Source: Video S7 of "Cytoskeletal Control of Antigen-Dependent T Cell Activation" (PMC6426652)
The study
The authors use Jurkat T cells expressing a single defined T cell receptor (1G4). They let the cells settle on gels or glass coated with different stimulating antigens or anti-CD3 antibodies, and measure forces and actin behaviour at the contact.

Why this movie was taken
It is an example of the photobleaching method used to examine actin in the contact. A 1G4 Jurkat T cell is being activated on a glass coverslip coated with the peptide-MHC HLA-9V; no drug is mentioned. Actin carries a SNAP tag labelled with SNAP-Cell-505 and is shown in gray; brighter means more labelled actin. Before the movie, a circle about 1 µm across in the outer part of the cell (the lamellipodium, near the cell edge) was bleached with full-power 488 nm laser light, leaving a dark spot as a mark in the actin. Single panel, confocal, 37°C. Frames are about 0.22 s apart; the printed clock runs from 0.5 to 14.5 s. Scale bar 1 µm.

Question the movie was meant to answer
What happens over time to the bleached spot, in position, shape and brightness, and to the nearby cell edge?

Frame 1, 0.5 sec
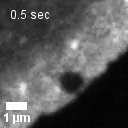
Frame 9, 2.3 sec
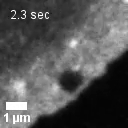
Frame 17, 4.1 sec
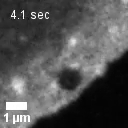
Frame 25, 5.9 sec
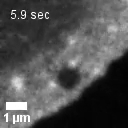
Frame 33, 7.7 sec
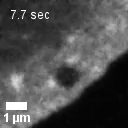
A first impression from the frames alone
Dense actin foci ride with the flow over a glass-bound ligand instead of staying anchored. Frames: all four foci move toward the cell center by about 0.5-0.8 µm while visible, at about the mark's pace. None stays in place, and the surrounding network does not visibly slow or bend around them. Known: WASP-dependent actin foci have been described at TCR microclusters. Inference: if HLA-9V is held firmly on the glass, a focus fixed to bound receptors should lag behind the flow or stay put. These foci therefore probably do not sit on firmly anchored receptors, or they slip and rebind quickly, or they are folds or protrusions carried by the network. This weakens the microcluster reading offered in my summary. It also bears on how force reaches the antigen, since foci that slip freely would make poor clutch points.

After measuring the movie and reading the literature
Bright actin spots drift inward with the flow
In one activating T cell, five of seven bright actin spots drifted inward at roughly the pace of the actin around them instead of staying put over the glass-bound antigen, but nothing in the movie shows whether they sit on receptors.

Do bright actin foci in the lamellipodium stay over glass-bound antigen, or travel with the actin? In this one cell, five of seven bright spots travel. Stated first: the tests that would identify them (receptor, ligand and membrane channels on the same foci, or a z-stack) do not exist for this movie.

Seen. With the edge stationary, the bleached mark moves inward at 3.1 um/min. Large, small, patch and upper-right foci move 0.54-0.79 um inward; a fading fifth moves 0.27 um by frame 38. Actin texture between them moves at 2.6-3.1 um/min over the outer 2.5 um. Focus-to-network ratios are 0.86, 1.02, 1.32, 1.16 and 1.03; the mark itself scores 0.88, so 0.86 is not a detectable lag.

Against. The reader's fourth, the margin focus, cannot be tracked cleanly, so 'all four' becomes three of four. The patch outruns its neighbours by 30%, possibly because it is growing. A dim interior spot, 3.6 um inside, does not move inward; it helps exclude drift, but also shows that not every spot rides.

Repeat. In one other HLA-9V cell, Video S6, outer spots move inward at 2.5 um/min (IQR 1.0-3.55), 4% stationary, while deep spots are often still. That repeats the inward movement, not the speed match, which was not tested there. The authors' jasplakinolide panel shows features stopping with the flow.

Interpretation. Firm anchoring of the five foci is disfavoured if the ligand is immobile, which the coating suggests but nobody measured here. Moving with the flow does not itself argue against microclusters: the source shows microclusters riding actin, on bilayers. In Video S6 actin texture co-varies with the membrane dye (r 0.34-0.66 against a near-zero null) and bleed-through is unlikely, so thickness or small folds are plausible. That is an inference from another cell and from texture; the signal at spots was only modestly raised, and microdot foci elsewhere were not membrane-enriched (PMC4355629). Slipping receptor contacts stay open: HLA-9V bonds last about 3 s in solution, and gel beads load and fail after about 139 nm. The cause is untested.

Novelty is low. Fig. 3A appears to be this very cell with foci visible, and Fig. 3D has a bright streak near-parallel to the mark. The nearest paper opened, PMC5778112, found Jurkat actin flow alike on mobile and immobile anti-CD3, slowed by integrin ligand instead. What remains is focus-by-focus speeds in one cell on pMHC glass: an ordinary case of carriage by flow.

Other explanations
These overlap in part, so the figures need not sum to one.
1. Receptor-linked foci whose TCR-pMHC bonds slip and rebind (about 0.25). For: HLA-9V solution koff 0.33/s, about 3 s (Fig. 3F); on gel, load-fail cycles, median 139 nm over 9.3 s. Against: nothing places a focus on a receptor. Untested.
2. Foci on receptors firmly held on immobile glass ligand (about 0.03 for the five secure foci): contradicted by their motion, unless the adsorbed ligand layer is dragged. Not excluded for the interior spot or margin focus.
3. Upper actin moving over a held lower layer (about 0.1): PMC2912367 proposes this layering. A single confocal plane cannot exclude it.
4. Stage drift (under 0.02): static edge, interior spot not moving inward.
5. Tracking pulled by the mark or by blending and growth: likely for the margin focus, possible for the patch (ratio 1.32); unlikely for the large and upper-right foci 2-3 um away.

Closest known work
Nearest: PMC5778112 (passages opened). Same: Jurkat lamellipodial actin flow on immobile and mobile anti-CD3 alone is comparable (85-95 nm/s on glass), so fixed TCR ligand does not hold the actin; VCAM-1 slows it to about 15 nm/s. Differs: anti-CD3, and network speed rather than individual foci.
PMC2912367 (passages opened): actin slows from 88 to 58 nm/s over TCR clusters confined at barriers; a contrast case.
PMC4355629 (passages opened): WASP-dependent foci at TCR microclusters, mobile on bilayers, formed on fixed microdots. Differs: primary T cells, receptors marked.
PMC6426652 (source, passages opened): as described above.
PMC12936205 (abstract only): most microclusters move inward, some outward.
Babich 2012, Murugesan 2016 and Kaizuka 2007 are cited by the source, not opened.
Left as new: only focus-by-focus speeds against local network on pMHC glass, in one cell; no new mechanism.

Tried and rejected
A disk fit of the mark jumped to the cell exterior after about 7 s (5.98 um/min) and was discarded for segmentation.
The first centroid gave the mark 2.60 um/min with a slow start of 1.7; with segmentation the slow start disappears (3.2).
The region-wise flow map (1.3-3.0 um/min) included static edge and interior and reads low; windows away from the edge replaced it.
The margin focus was dropped as evidence.
The red-at-spots average in Video S6 was weak; the angular-null test is stronger but is about texture, not foci.
Not run: focus-against-network ratio in Video S6, tracking in Videos S1 and S3, and membrane signal at individual moving foci.

